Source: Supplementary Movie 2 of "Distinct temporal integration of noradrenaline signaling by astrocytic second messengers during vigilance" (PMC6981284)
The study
The authors use two-photon imaging in living mice to follow calcium and cAMP in cortical astrocytes, and test how activity of noradrenaline-releasing axons from the locus coeruleus relates to each of them.

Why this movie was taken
It is part of the basic description of astrocyte signals with optogenetic stimulation of these axons, using different stimulation lengths. NAT-Cre mice carry the light-gated channel ChR2-EYFP in noradrenergic locus coeruleus neurons. Astrocytes in the parietal cortex express the red cAMP probe Pink Flamindo (GFAP promoter; brighter when cAMP rises), shown here in pseudocolour. The mouse is under isoflurane. Blue-light-sensitive axons are stimulated for 30 s (10 Hz, 50 ms LED pulses) through the objective; a shutter blocks the detectors during stimulation. Single panel, field about 400 x 400 µm. The printed clock runs from -9 to 30 s over 40 frames, about 1 s apart; how clock zero relates to the start or end of stimulation is not stated.

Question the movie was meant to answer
Does the cAMP signal in astrocytes differ before and after 30 s of axon stimulation, and if so, in which cells and when?

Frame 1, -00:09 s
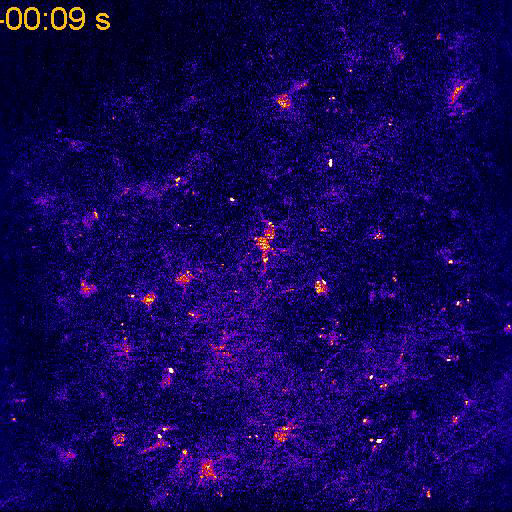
Cortical astrocytes are at what is probably their resting cAMP level here, awaiting noradrenaline from locus coeruleus axons that branch widely through the cortex. In other work, noradrenaline released from these axons acts on astrocyte α1 receptors to raise calcium through Gq and IP3, and on β receptors to drive adenylyl cyclase through Gs and raise cAMP. cAMP can in turn promote glycogen breakdown through PKA. The experiment forces the axons to fire through ChR2 for 30 s and asks whether enough noradrenaline builds up for Pink Flamindo to report a cAMP rise.

Scattered astrocytes show the probe in their somata, and a few also in stout proximal branches, such as the cell near the centre, which sends out one thick branch and touches a second rounded body, probably a neighbouring soma. The dim haze between them probably comes from fine processes that are too thin to resolve. Pink Flamindo is a single-intensity probe, so a brighter soma may simply hold more probe, and this frame alone cannot rank cells by cAMP. The tiny saturated specks are probably autofluorescent deposits or probe aggregates rather than cAMP hot spots. Isoflurane generally lowers locus coeruleus firing, so spontaneous noradrenaline release is probably low, which would leave room for an evoked rise.

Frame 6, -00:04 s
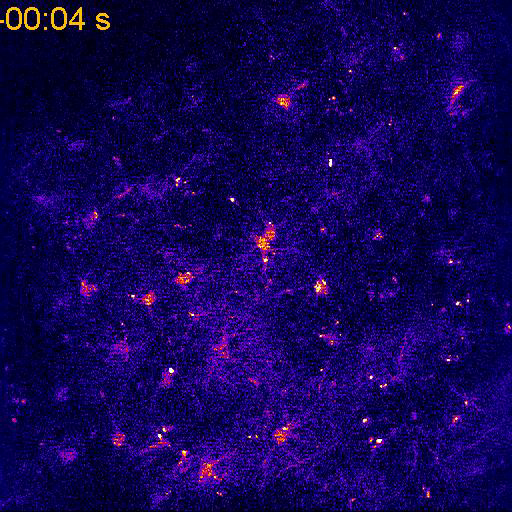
The astrocytes hold their cAMP steady over these five seconds. Pink Flamindo stays about as bright in the central cell, in the somata flanking it and in the cells deeper in the field, with no cell showing a sustained rise or fall. Synthesis by adenylyl cyclase and breakdown by phosphodiesterases are probably close to balanced, with little noradrenaline reaching β receptors under isoflurane. A small or very local cAMP change in fine processes could still be lost in the noise.

Thin processes sharpen and fade from one second to the next without a matching change in their somata, which fits slight tissue motion through the focal plane better than cAMP pulses. This flat stretch therefore gives each cell its own reference: a later response should exceed this flicker and persist in the same soma, while the saturated specks, already constant here, should not follow it.

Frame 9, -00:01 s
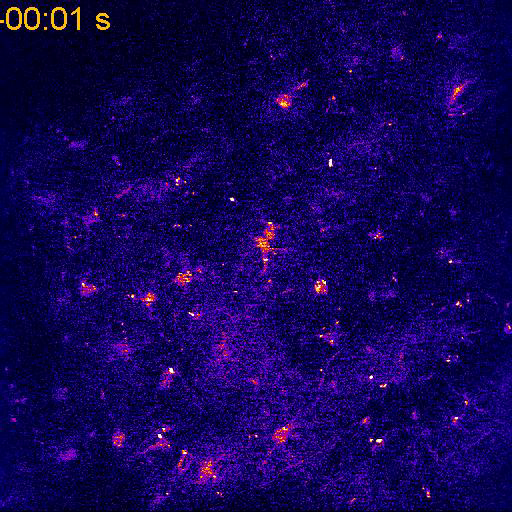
Astrocyte cAMP still shows no sustained change: Pink Flamindo in the central cell, its flanking somata and the cells farther out only flickers around its earlier level. The fainter soma below the central cell changes outline and brightness from second to second, but without a consistent direction, so it is not a response.

The steadiness also bears on the light-gated axons. Two-photon scanning can weakly excite ChR2, yet these astrocytes show no progressive cAMP rise while being scanned, so imaging alone is probably not releasing enough noradrenaline to keep driving β receptors upward. A small, constant drive that began before the movie would look equally flat and cannot be excluded.

If clock zero marks the stimulation, these are the last unstimulated frames. Because the detectors are shuttered during the light, any cAMP that builds up then would first appear as a step between frames, hiding its onset.

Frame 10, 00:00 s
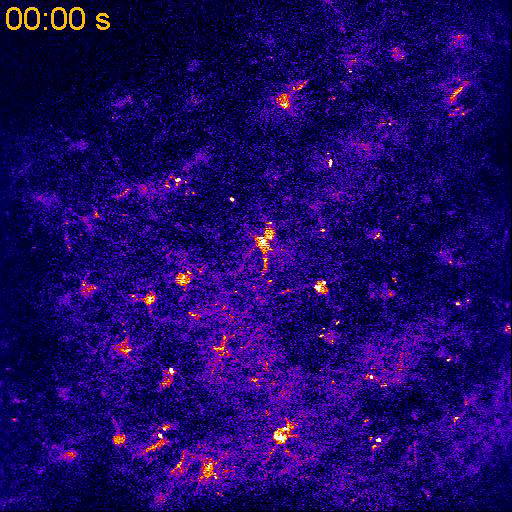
Many astrocytes now probably hold more cAMP, as expected if noradrenaline released by the driven axons has engaged β receptors and adenylyl cyclase. Pink Flamindo steps up far beyond the earlier flicker, by nearly half in the average soma. The central soma, its lower branch and several flanking somata gain clearly; a soma low in the field nearly doubles and its branches now stand out, and so does a fainter soma below the left flanking pair. The haze between somata also brightens, by about a third, suggesting that fine processes take part. The response is uneven: the upper branched cell gains a third to a half, while a cell on the left gains only about a sixth, perhaps because local release, receptors or probe level differ.

So broad a step in one clock second suggests that the shuttered 30 s fall in this gap, hiding the onset. The isolated specks brighten far less, which argues against a general gain change. Some outlines shift, so refocusing may contribute. Blue light can transiently brighten sensors built on mApple (PMC7270359), although blue light alone changed Pink Flamindo little in cultured cells (PMC5544736); persistence in the same somata will help separate these.

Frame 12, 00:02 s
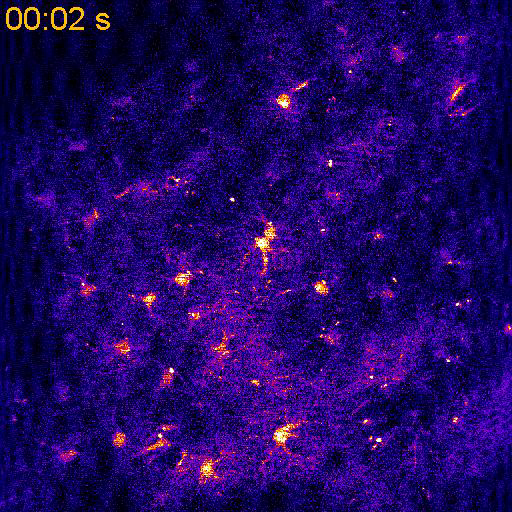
The astrocytes probably keep their cAMP raised: Pink Flamindo stays bright in the central soma and its lower branch, in the flanking somata, and in the strongly responding cell low in the field. It climbs little across the population, so the level looks more like a plateau than a continuing rise. If the axons have just stopped firing, lingering noradrenaline and active adenylyl cyclase could still be offsetting phosphodiesterase breakdown, a balance that commonly takes many seconds or longer to reset.

The upper branched cell, which had already responded at clock zero, gains further: its soma goes from about a third to about 60% above rest, and its process brightens too. It could be accumulating cAMP more slowly than its neighbours, but its outline also sharpens, so a small focus shift could explain part of the extra gain.

Persistence in the same somata makes one-frame flicker unlikely and weakens a very brief blue-light effect on the probe, though two seconds cannot exclude a slower one or a lasting focus shift.

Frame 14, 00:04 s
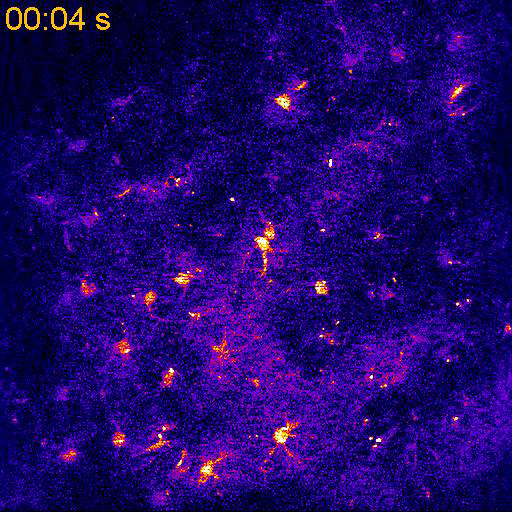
The astrocytes probably keep cAMP near its raised level, with synthesis still roughly matching phosphodiesterase breakdown. Pink Flamindo stays bright in the central soma and its lower branch, and in most flanking somata, with no large common rise or decline.

The strongly responding astrocyte low in the field shows its branches more clearly over these two seconds, several now radiating from the soma, and its neighbour also shows longer processes. cAMP could be rising in these branches, either made locally at β receptors or diffusing from the soma, a distance it can plausibly cover in seconds. A focus shift is at least as likely, because a flanking soma dims while a thin process below it sharpens, and a cell farther left fades.

The upper branched cell stays well above its resting level, with its soma now about 70% up, so its response is sustained; only whether it lagged its neighbours is uncertain. Four seconds of persistence further weakens a very brief blue-light effect on the probe.

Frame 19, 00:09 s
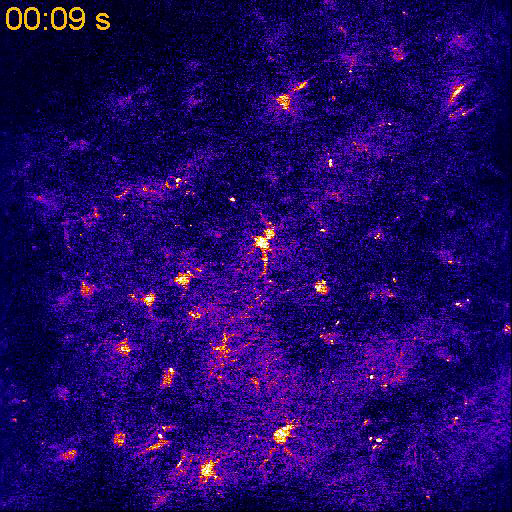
The astrocytes probably still hold raised cAMP nine seconds into the clock, with no shared decline: Pink Flamindo stays bright in the central soma and its lower branch, in the flanking somata, and in the strongly responding soma low in the field, and the average soma sits nearly 60% above rest. If the axons have stopped firing, transporters should be clearing noradrenaline, so the persistence probably reflects β receptors and adenylyl cyclase that remain active, slow cAMP breakdown, or both. It makes a brief blue-light effect on the probe still less likely.

The low cell's branches fade again while its soma stays bright, which favours a focus shift over cAMP spreading into them. The upper branched soma also dims over these seconds, so part of its late gain may have been focus, but it remains nearly half above its resting level. A soma left of centre brightens as its thin process fades, and the processes of the faint cell below the central one sharpen only briefly, so neither is a convincing new response.

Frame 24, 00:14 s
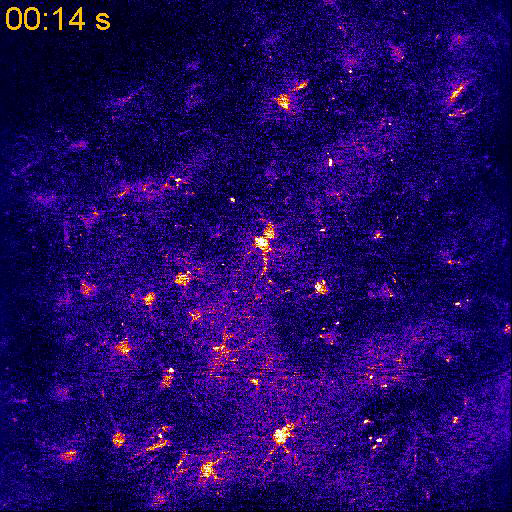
The astrocytes probably keep cAMP raised to 14 s, with no population-wide return toward the pre-stimulation level. Pink Flamindo stays bright in the central soma and the strongly responding soma low in the field. Several flanking somata look slightly dimmer by the end, but no more than they flicker from second to second, so phosphodiesterases have not visibly begun to win over synthesis. If axon firing ended at clock zero, the cAMP signal is outlasting it by many seconds, as a slow β receptor and adenylyl cyclase pathway could do. A lasting focus change or slow blue-light effect on the probe remains possible.

The low astrocyte's lower branches are clear again through most of this interval, while its soma changes little. Their loss and return fits a shifting focal plane better than cAMP moving into and out of them. The upper branched soma holds nearly half above its resting level, so it belongs with the sustained responders.

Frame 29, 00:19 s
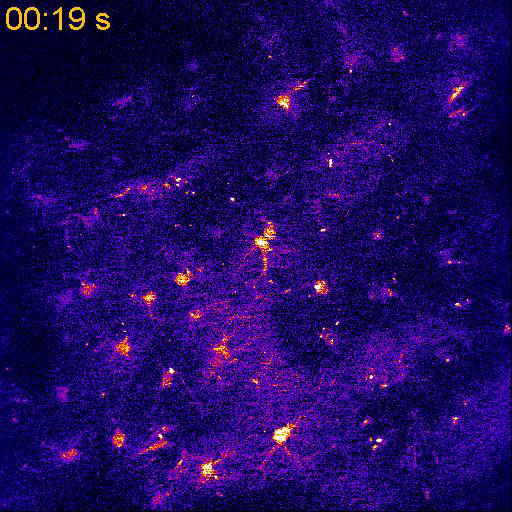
The astrocyte somata probably still hold raised cAMP at 19 s. Pink Flamindo stays bright in the strongly responding soma low in the field and in most flanking somata, with the average soma still more than half above rest. The central soma looks slightly dimmer at the end, but within its earlier flicker, while the low cell's neighbour is unchanged or slightly brighter. Such mixed small shifts do not suggest somata switching off together. The upper branched soma dips and recovers again, still well above its resting level.

The haze of fine processes also persists around the central and low cells, so the raised signal is probably not confined to somata. Yet it has slipped slightly across the field, from about a third to about a quarter above rest, which could mean that phosphodiesterases are starting to outpace synthesis in fine processes first, or that focus is drifting. The patch just beyond the central cell's lower branch looks dark throughout but has brightened by about a third over its own resting level, so its processes may be responding too; an overlying vessel or low probe expression could keep it dim.

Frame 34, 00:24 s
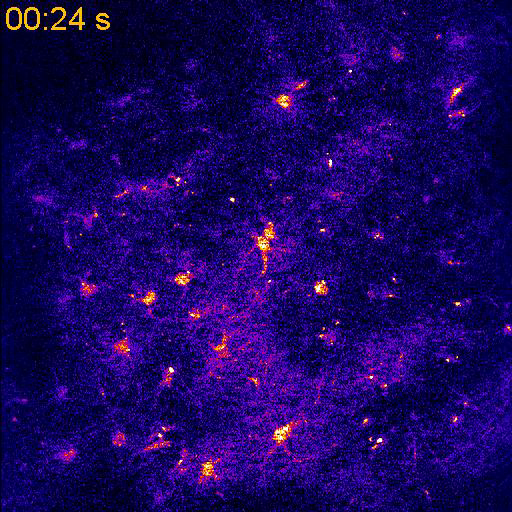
The astrocytes are probably beginning to lose cAMP: by 24 s Pink Flamindo falls across the population, from about half above rest in the average soma at 20 s to about 40%, and from a quarter to under a fifth in the haze. This fits phosphodiesterases now outpacing synthesis as noradrenaline or β-receptor drive fades. The drop is sharpest over the last two seconds and in the lower and left part of the field. There the small soma farther left returns almost to rest, while the strongly responding low soma and its neighbour dim but stay clearly raised. The flanking somata nearer the centre change less.

A tilt or shift of the focal plane probably adds to the regional difference. The low cell's straight lower branches fade as a curved process appears beside them, and the left flanking soma shrinks to a fainter outline and then partly recovers. Focus alone explains the broad dimming less well, because the thick haze falls along with the somata and the tissue has barely moved sideways. Bleaching is unlikely, because the signal was flat before clock zero.

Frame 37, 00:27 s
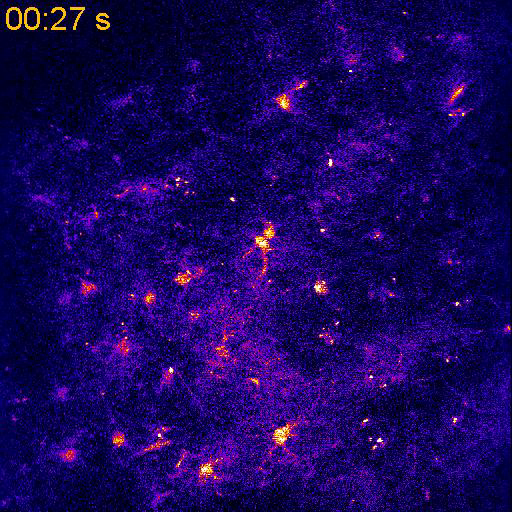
The astrocytes probably continue to lose cAMP slowly to 27 s: Pink Flamindo in the average soma is now about a third above rest, and the haze little more than a tenth, so breakdown is probably outrunning synthesis. The strongly responding low soma brightens for one second and dims again, staying below its earlier plateau although still nearly twice its resting level. Its neighbour is also below its earlier level, and the small soma farther left recovers part of its fall. These rebounds are probably flicker or focus shifts laid over the decline rather than new cAMP synthesis.

Some flanking somata left of the central cell look fainter, one of them down to about its resting level in the last second, while the central soma holds and a thin side process appears from it. The low cell's lower branches sharpen and then partly fade again. Cells therefore seem to be returning at different rates, though a moving focal plane exaggerates the differences from second to second.

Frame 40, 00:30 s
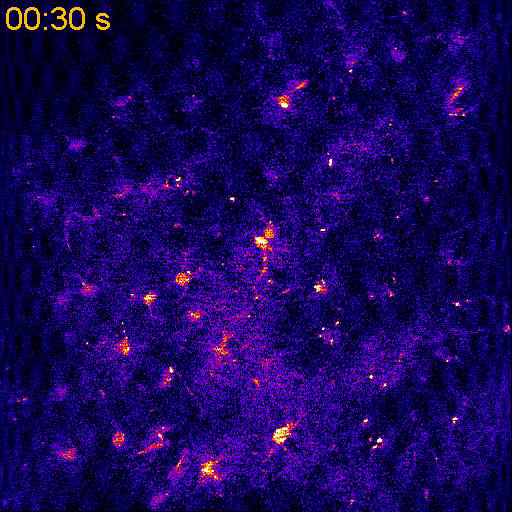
The astrocytes are probably partway through recovery as the movie ends. Pink Flamindo remains about 30% above rest in the average soma, roughly half of its earlier rise, and the haze has lost more than half of its gain. The strongly responding low soma keeps most of its rise and the central soma about half, while the left-hand cell and the soma on the right of the central cell are back near rest. A flanking soma left of the central cell that had looked faint at 27 s brightens again slightly. The central cell's side process fades, and the low cell's branches dim as its neighbour's sharpen. These last shifts fit focal movement, and the last frame's coarser image texture makes its fine detail less reliable.

Across the movie, most somata and the surrounding haze step up at clock zero, hold for about 20 s and then decline together at unequal rates, without fully returning. That fits noradrenaline driving β receptors and adenylyl cyclase, with phosphodiesterases slowly removing cAMP afterwards. This movie alone cannot prove that route: it shows no β-receptor block or light-only control, and focus drift or a slow blue-light effect on the probe could contribute.

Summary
When noradrenaline axons fire, astrocytes are thought to bind the released transmitter at β receptors, make cAMP through Gs and adenylyl cyclase, and remove it with phosphodiesterases. From -9 to -1 s the astrocytes held steady; Pink Flamindo only flickered, so synthesis and breakdown were probably balanced under isoflurane.

At 0 s, many somata and the haze of fine processes between them stepped up together, by nearly half in the average soma and a third in the haze. A soma low in the field nearly doubled, the central, flanking and upper branched somata gained clearly, and a left-hand cell gained little. Such a step within one clock second suggests that the shuttered stimulation falls there, hiding how cAMP rose. Somata held or crept slightly higher to nearly 20 s, while the haze slipped a little earlier. From about 20 s both declined, until the average soma was about 30% and the haze 13% above rest. Cell-by-cell flicker from focal movement overlay this fall. The pattern suggests receptor and cyclase activity outlasting transmitter release, then phosphodiesterases gradually winning. Recovery was only partly captured. In cortical pyramidal neurons, brief noradrenaline-axon stimulation activates PKA for minutes (PMC7645030).

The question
Yes for the signal, with limits on cause. The astrocytes' Pink Flamindo signal is flat from -9 to -1 s, higher from 0 s, near its plateau until about 19 s, and declining but still raised at 30 s. The low soma, its neighbour, the central soma, the upper branched cell and several flanking somata show the rise; the left-hand cell shows least. Isolated specks brighten far less, which argues against a general gain change, although their centres are saturated. The movie cannot show the onset or the end of recovery, and the clock does not state where stimulation sits. Blue light alone changed Pink Flamindo little in cultured cells (PMC5544736), but with one field, and no β-receptor block or light-only control, the movie cannot exclude contributions from focus or a slow light effect on the probe.

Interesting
1. Astrocytes differ in how much they respond and how fast they recover: the low soma nearly doubles and loses only about a quarter of its rise, while the soma on the right of the central cell and the left-hand cell return almost to rest. They may differ in nearby axon release, β receptors, phosphodiesterases or probe level. I am fairly sure of the differences in size, less sure of those in recovery, because focus drifts. Repeated stimulation with a longer recording, then a phosphodiesterase blocker, would separate these.

2. The haze slips slightly by 19 s, while the somata still hold, and loses a larger share of its gain by the end. Thin processes have much membrane for their volume and could clear cAMP sooner than somata. Confidence is low, because out-of-focus soma light and focus drift contribute. A membrane-targeted cAMP probe with a second, cAMP-insensitive fluorophore would test it.

3. In the study's separate noradrenaline-sensor movie, also with 30 s stimulation, the signal steps up and is still about 30% above rest at 29 s, while cAMP here is falling. Receptor desensitisation or phosphodiesterase activation could lower cAMP before noradrenaline is gone, but the sensor may release noradrenaline slowly and the recordings are separate. Confidence is low. Imaging both probes in one field would show whether cAMP really falls first.

